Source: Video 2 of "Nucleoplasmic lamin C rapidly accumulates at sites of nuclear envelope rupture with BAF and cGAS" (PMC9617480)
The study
The authors use a 405-nm laser to rupture a small spot of the nuclear envelope in cultured mouse embryonic fibroblasts (MEFs), and follow lamins and other proteins by live imaging and immunofluorescence.

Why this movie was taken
It follows endogenous lamins A and C, as a check on experiments with ectopically expressed tagged lamins. One wild-type MEF is shown in two greyscale panels. Left: sfGFP-DARPin-LA6, a genetically encoded probe that binds the head domain of lamins A and C with moderate affinity (it does not tell the two apart). Right: NLS-sfCherry, a fluorescent protein with nuclear localization signals, used to monitor the integrity of the nuclear compartment. The yellow arrowhead marks the laser-targeted site; a 2-µm diameter spot at the nuclear envelope was irradiated for 10 s after the first image. Confocal imaging (FV1000), one frame about every 10 s, for about 3 min 10 s by the printed clock; played at 1 frame/s. Scale bar 5 µm.

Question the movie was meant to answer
Does the distribution or brightness of either marker change after laser irradiation of the nuclear envelope, and if so where and when?

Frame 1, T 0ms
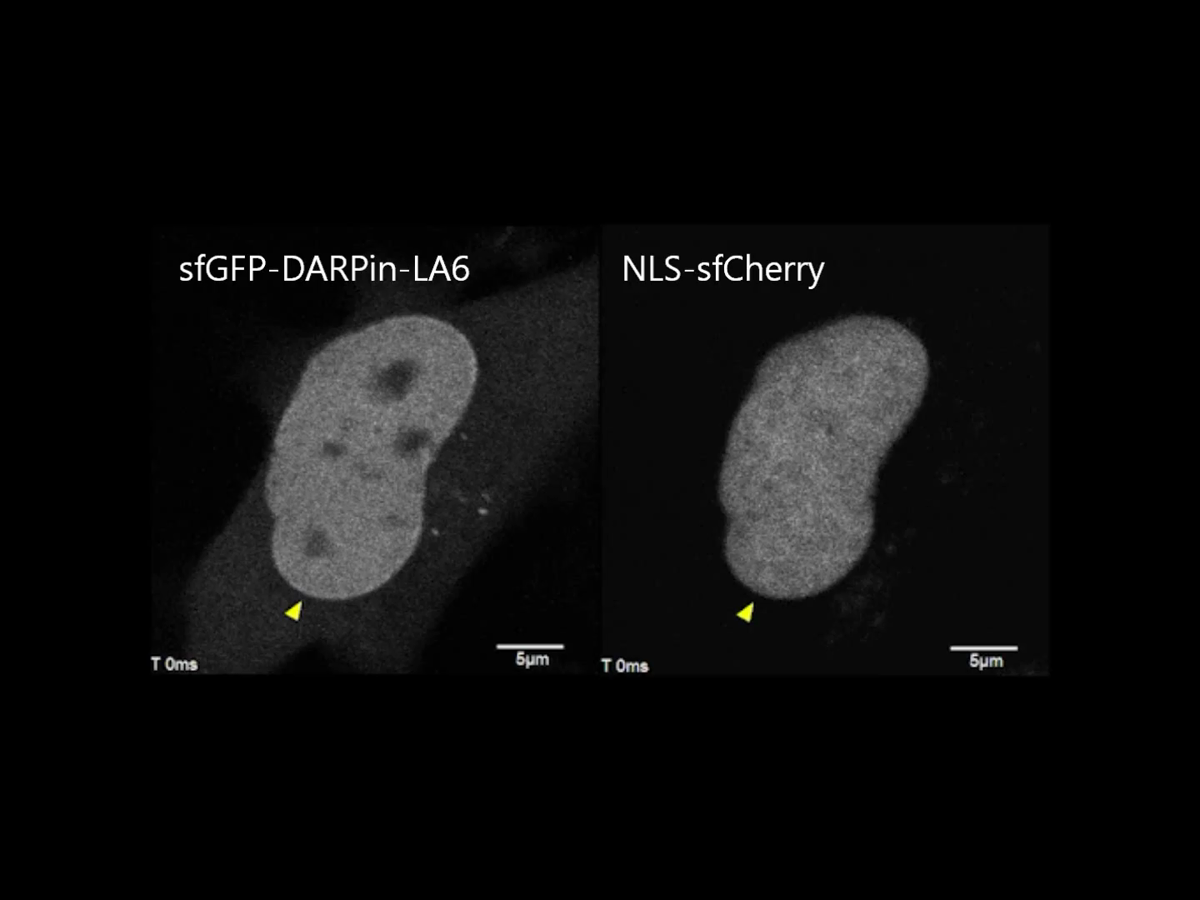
The nuclear envelope of this fibroblast is still intact, keeping nuclear and cytoplasmic proteins apart before the laser strikes. The envelope is a double membrane pierced by pore complexes and lined on the inside by the lamina, a meshwork of lamin filaments that gives it mechanical support. Importins carry NLS-sfCherry in through the pores faster than it can leak out, so it fills the nucleus and is almost absent from the cytoplasm, which is good evidence that the barrier is sealed.

The DARPin probe reports endogenous lamins A and C only indirectly, because bound and free probe look alike. It traces a slightly brighter thin rim, consistent with the lamina, but also fills the nucleoplasm. That interior signal probably combines unbound probe with the mobile nucleoplasmic pool of lamins A/C known from other work. The probe is reduced in several patches, probably nucleoli, and a weak cytoplasmic signal outlines the cell body, presumably free probe.

At the marked lower pole, neither marker shows a gap, leak or local enrichment. Irradiation will test whether opening the envelope there lets NLS-sfCherry escape, and whether lamins A/C are lost from the damaged site or gather there, perhaps drawn from the nucleoplasmic pool.

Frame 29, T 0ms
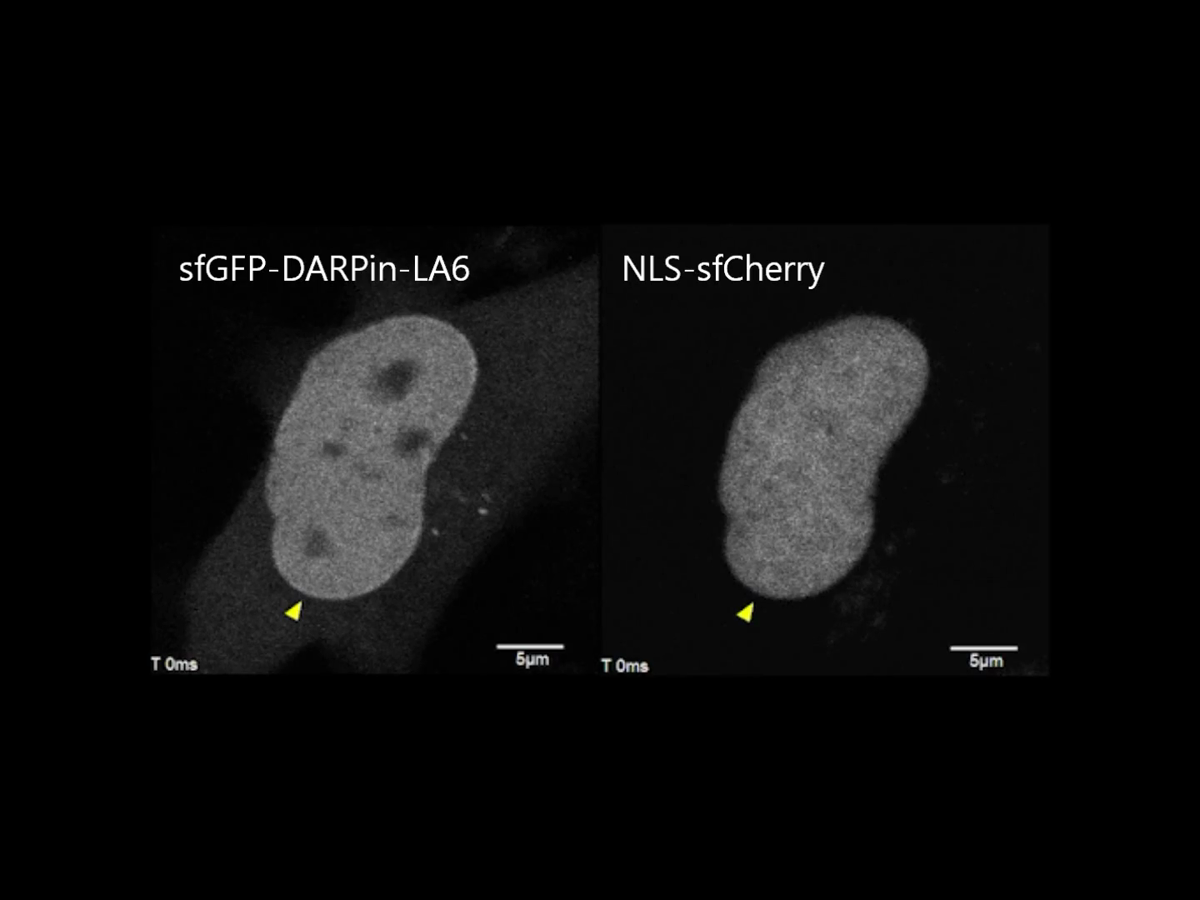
The nucleus is still in its intact, pre-irradiation state: NLS-sfCherry remains confined inside the envelope, and the DARPin probe shows neither loss nor build-up of lamins A/C at the marked pole. The printed clock has not advanced from zero, and the nuclear texture and cytoplasmic spots match the previous frame, so this is almost certainly the same exposure held on screen during slow playback. It therefore adds no evidence about how stable the barrier or the lamina is over time, and remains the single baseline against which the first image after the laser should be judged.

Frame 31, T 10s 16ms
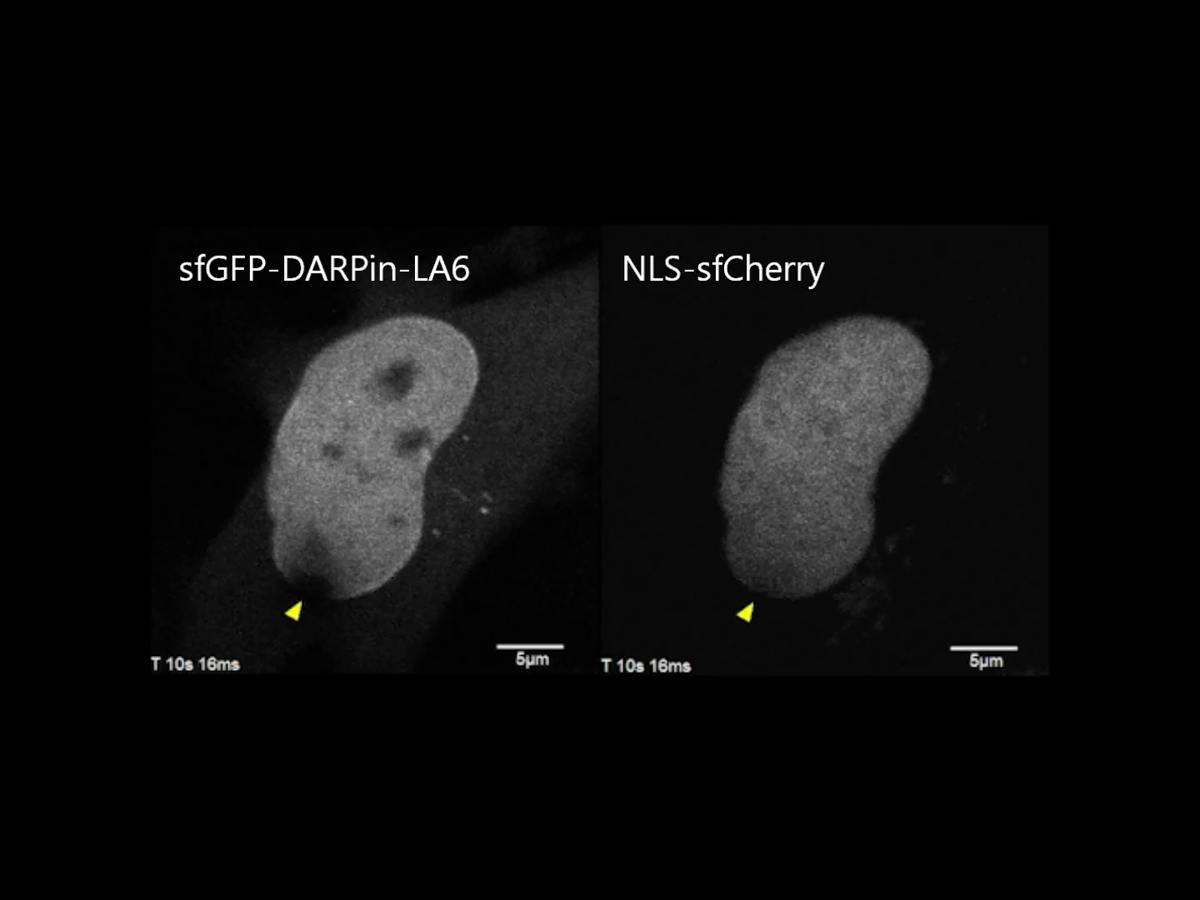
The laser has just hit the lower pole, and the nucleus has probably begun losing its barrier there. NLS-sfCherry has dimmed overall, most strongly in the half nearest the target, grading up toward the far pole. That slope fits a mobile protein draining through a local opening faster than diffusion can level it. No cytoplasmic rise is visible, perhaps because the leaked protein is diluted, so some bleaching of sfCherry cannot be excluded.

The DARPin probe shows a much sharper loss: a dark notch interrupts the rim at the target and fades into the nucleoplasm. This need not mean that lamins A/C are gone, since 405-nm light can bleach sfGFP, and the nearby cytoplasmic probe has dimmed too. Probe bound to lamins would be replaced slowly, which could keep the notch distinct. The rim elsewhere and the nuclear outline are preserved, and lamins A/C show no build-up at the site yet.

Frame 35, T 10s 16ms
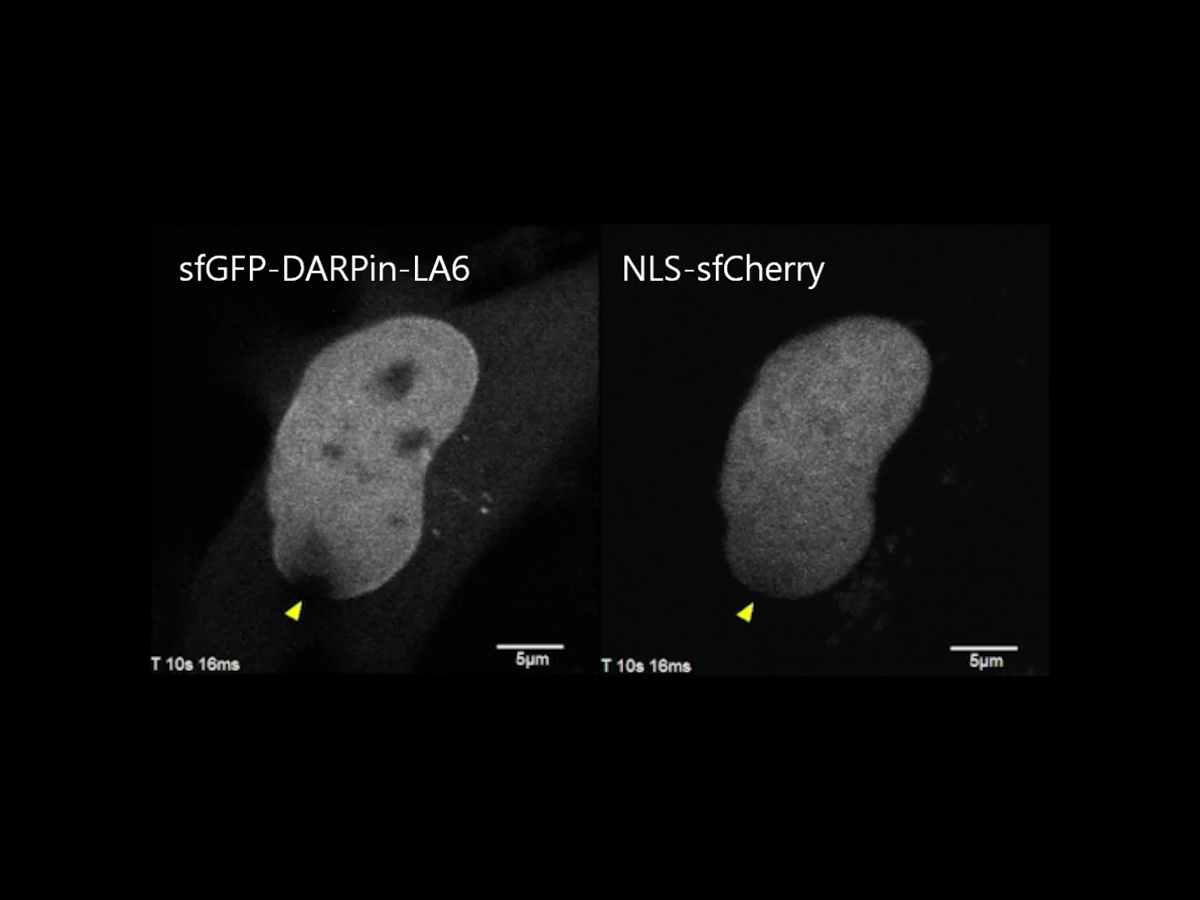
The nucleus is still at its first moment after irradiation: the printed clock has not moved from 10 s, and the DARPin notch, the NLS-sfCherry slope toward the damaged pole and the nuclear outline are all unchanged, so this is the same exposure held on screen. The apparent persistence of the notch therefore says nothing yet about how slowly lamin-bound probe exchanges, and the NLS-sfCherry slope cannot yet be called stable or draining.

The next new exposure should help separate the explanations. If the envelope is open, NLS-sfCherry should keep falling throughout the nucleus, whereas if the laser only bleached it, the remaining protein should even out by diffusion without much further loss. For lamins A/C, a notch that merely refills to the level of its surroundings would fit replacement of bleached probe, while a signal rising above the neighbouring rim would point to real accumulation at the damaged site.

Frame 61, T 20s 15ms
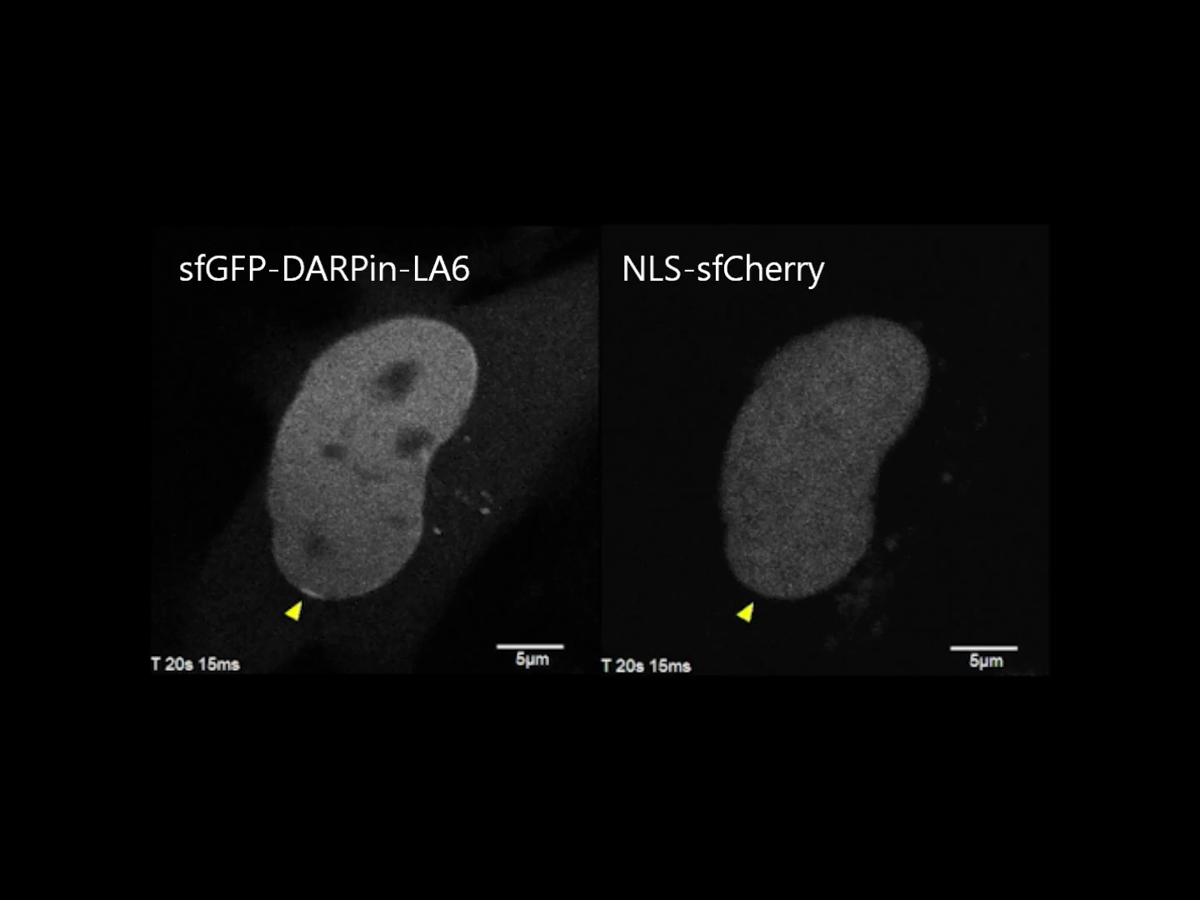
Lamins A/C now appear to be gathering at the damaged envelope while the nucleus keeps losing its soluble contents. A short, thin DARPin streak at the target outshines the neighbouring rim, so this is more than replacement of bleached probe. It probably reflects recruitment of mobile nucleoplasmic lamins within about 10 s, although newly exposed head domains could also bind more probe, and the probe cannot tell lamin A from lamin C.

The notch has largely refilled, so my earlier idea that slow exchange of bound probe would keep it distinct looks wrong. The small dark patch left inside is probably a nucleolus. Nucleoplasmic probe has fallen, most in the damaged half, fitting mixing of bleached probe plus leakage.

NLS-sfCherry has nearly evened out, with the damaged half still about 12% lower, but is much dimmer throughout, and the far half fell without a matching rise near the wound. Redistribution alone cannot explain that net loss, so an open envelope is now better supported, though no clear cytoplasmic rise is evident yet.

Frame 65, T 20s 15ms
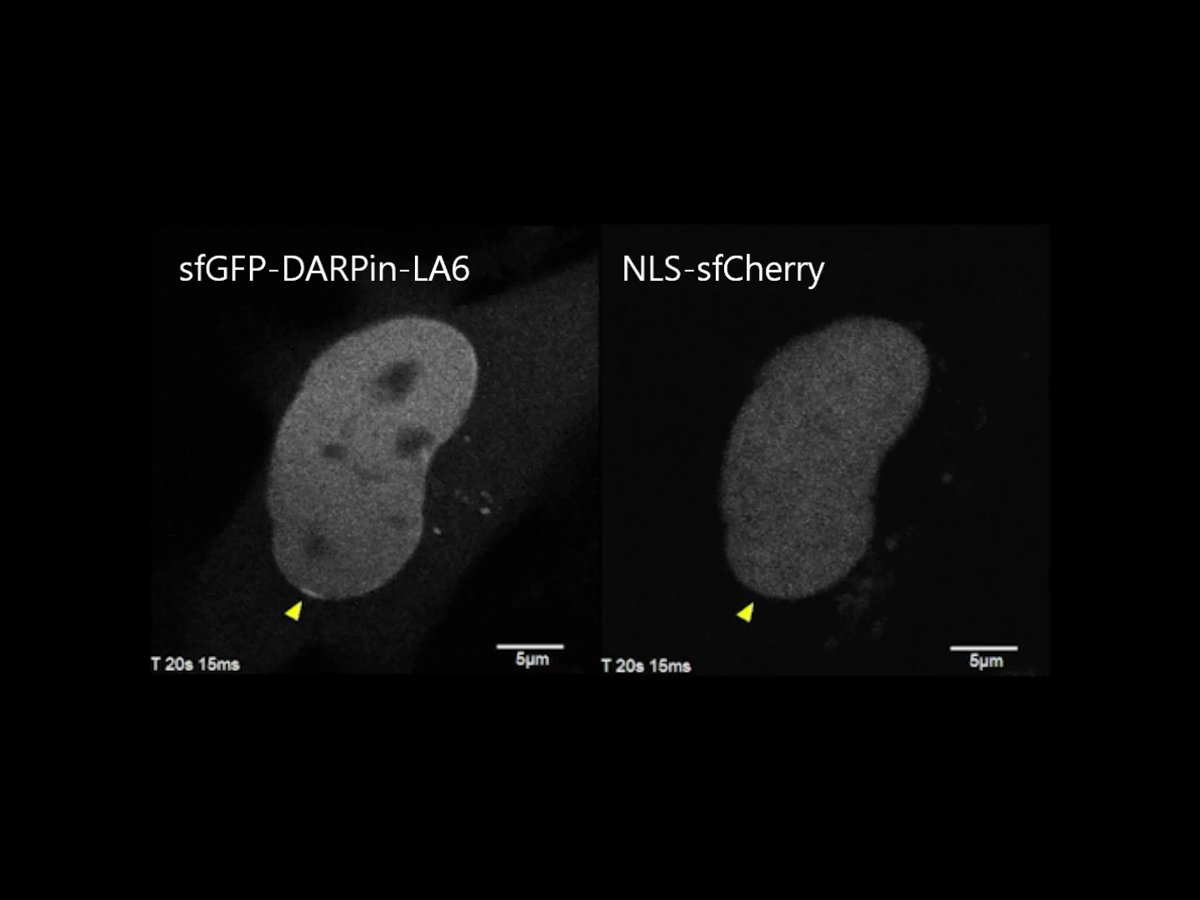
The nucleus is still at its 20 s state: the clock has not advanced, and the DARPin streak at the damaged envelope, the dimmer probe in that half of the nucleoplasm and the nearly even, reduced NLS-sfCherry are all unchanged. This is the same exposure held on screen, so it does not show that the lamin A/C enrichment is stable or that leakage has stopped.

The next new exposure can test both. If nucleoplasmic lamins A/C are still being recruited, the streak should brighten or lengthen along the envelope. If existing lamins had only exposed more head domains during the damage, the signal would probably level off early, though a plateau could equally mean that the binding sites were full. For the barrier, a further fall in NLS-sfCherry would fit an opening that still leaks, whereas a recovery would suggest that import is again outpacing loss through a resealed envelope.

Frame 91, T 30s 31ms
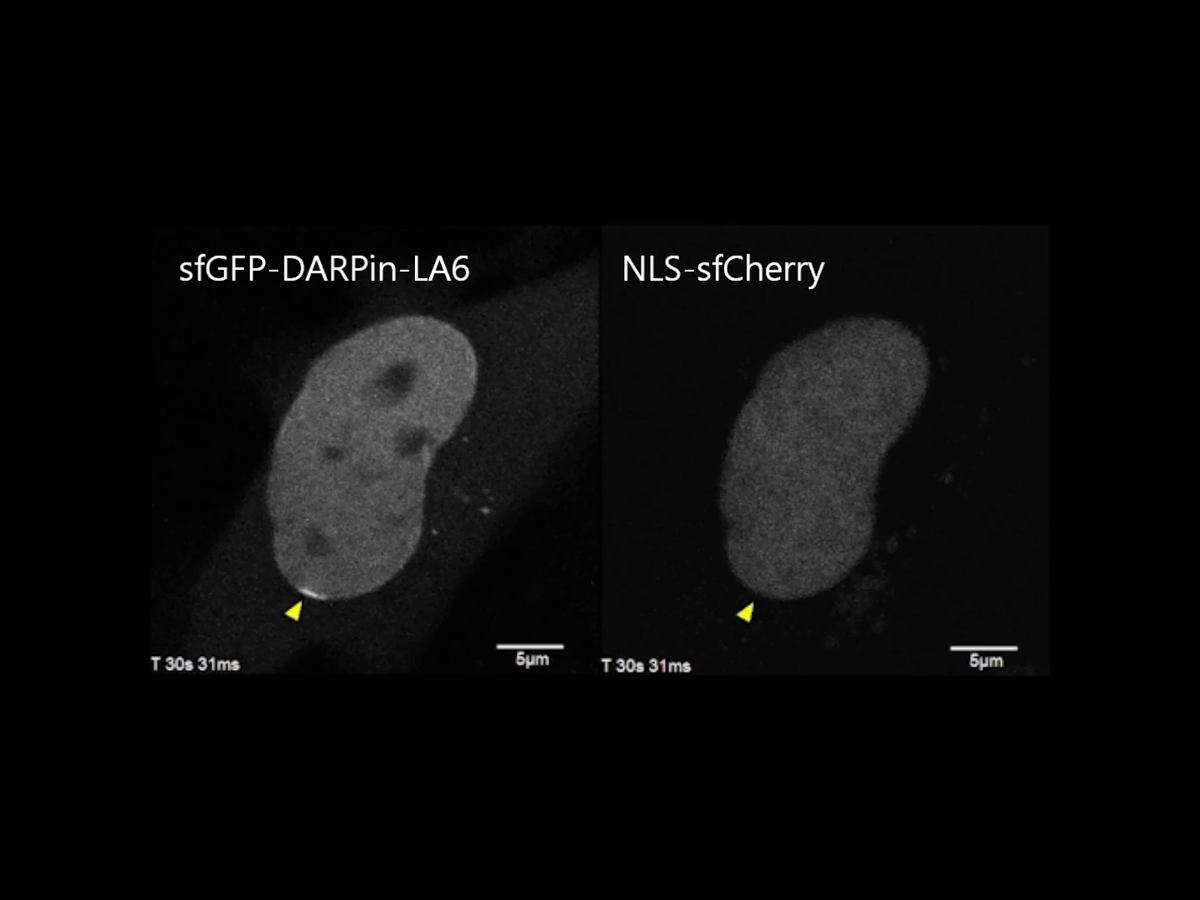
Lamins A/C keep accumulating at the damaged envelope. The DARPin streak is much brighter and more continuous than 10 s ago, yet still spans only about 2 µm, close to the irradiated spot, while the rim on either side has not brightened. Continued growth favours ongoing recruitment over a one-step exposure of head domains, though gradual exposure, or bleached probe exchanging for fluorescent probe on lamins already there, could add to it.

Nucleoplasmic probe has become more even, mainly because the far half dimmed. That fits mixing of a mobile pool, with some probe perhaps leaking out. A streak this small probably accounts for little of the loss, so the dimming does not by itself show that nucleoplasmic lamins are feeding it.

NLS-sfCherry is now uniform in the nucleus, about half its starting level and 6% lower than 10 s ago. A very faint haze of it has begun to appear in the cytoplasm beside the damaged pole but not along the opposite side. This is more direct evidence that nuclear protein is escaping at the wound, and it shows lamin build-up under way before any visible recovery of the barrier.

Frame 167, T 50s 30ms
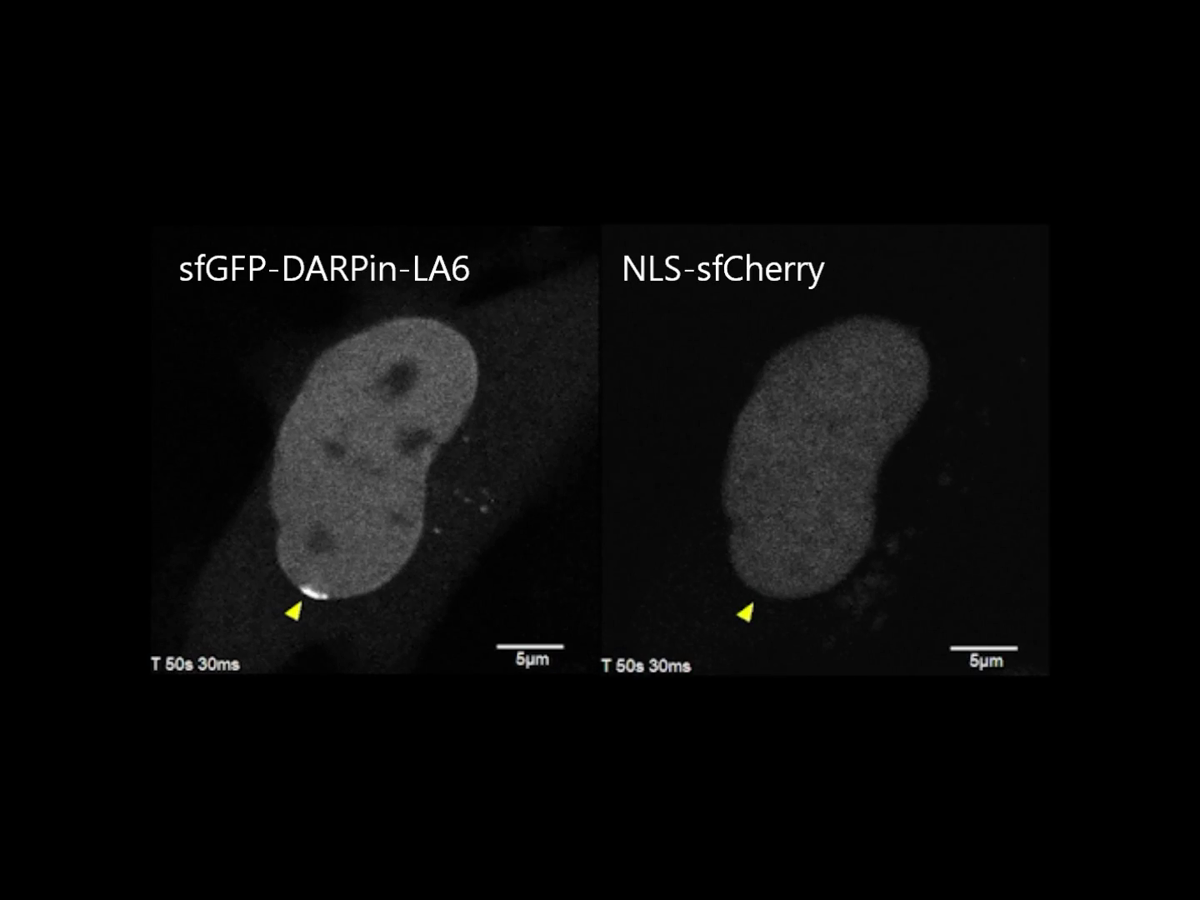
Lamins A/C are still building up at the damaged envelope, now as a thicker, much brighter patch. The DARPin signal rose through both 10 s steps without spreading much along the rim beyond about 2 µm, so binding seems confined to the irradiated site. A signal this bright can look thicker than it is, so the thickening does not prove that lamins extend inward. NLS-sfCherry shows no matching spot, which argues against general protein trapping or broad laser-induced autofluorescence. The continued rise makes prompt, one-step exposure of head domains less likely, and recruitment from the nucleoplasmic pool is the better guess. Later work in MEFs attributes this probe's build-up in the first 3 min to endogenous lamin C, because lamin A arrives much later (PMC11645434).

Nucleoplasmic probe is now nearly even, yet the dark patch near the wound persists, supporting its identity as a nucleolus.

NLS-sfCherry has dimmed another 6% in the nucleus, while its faint haze in the cytoplasm beside the damaged pole has more than doubled. Nuclear protein is therefore still escaping and spreading from the wound, and import has not visibly overtaken leakage. The shallow indentation on the flank near this pole is no deeper than before the laser, so the nucleus gives no local sign of collapsing.

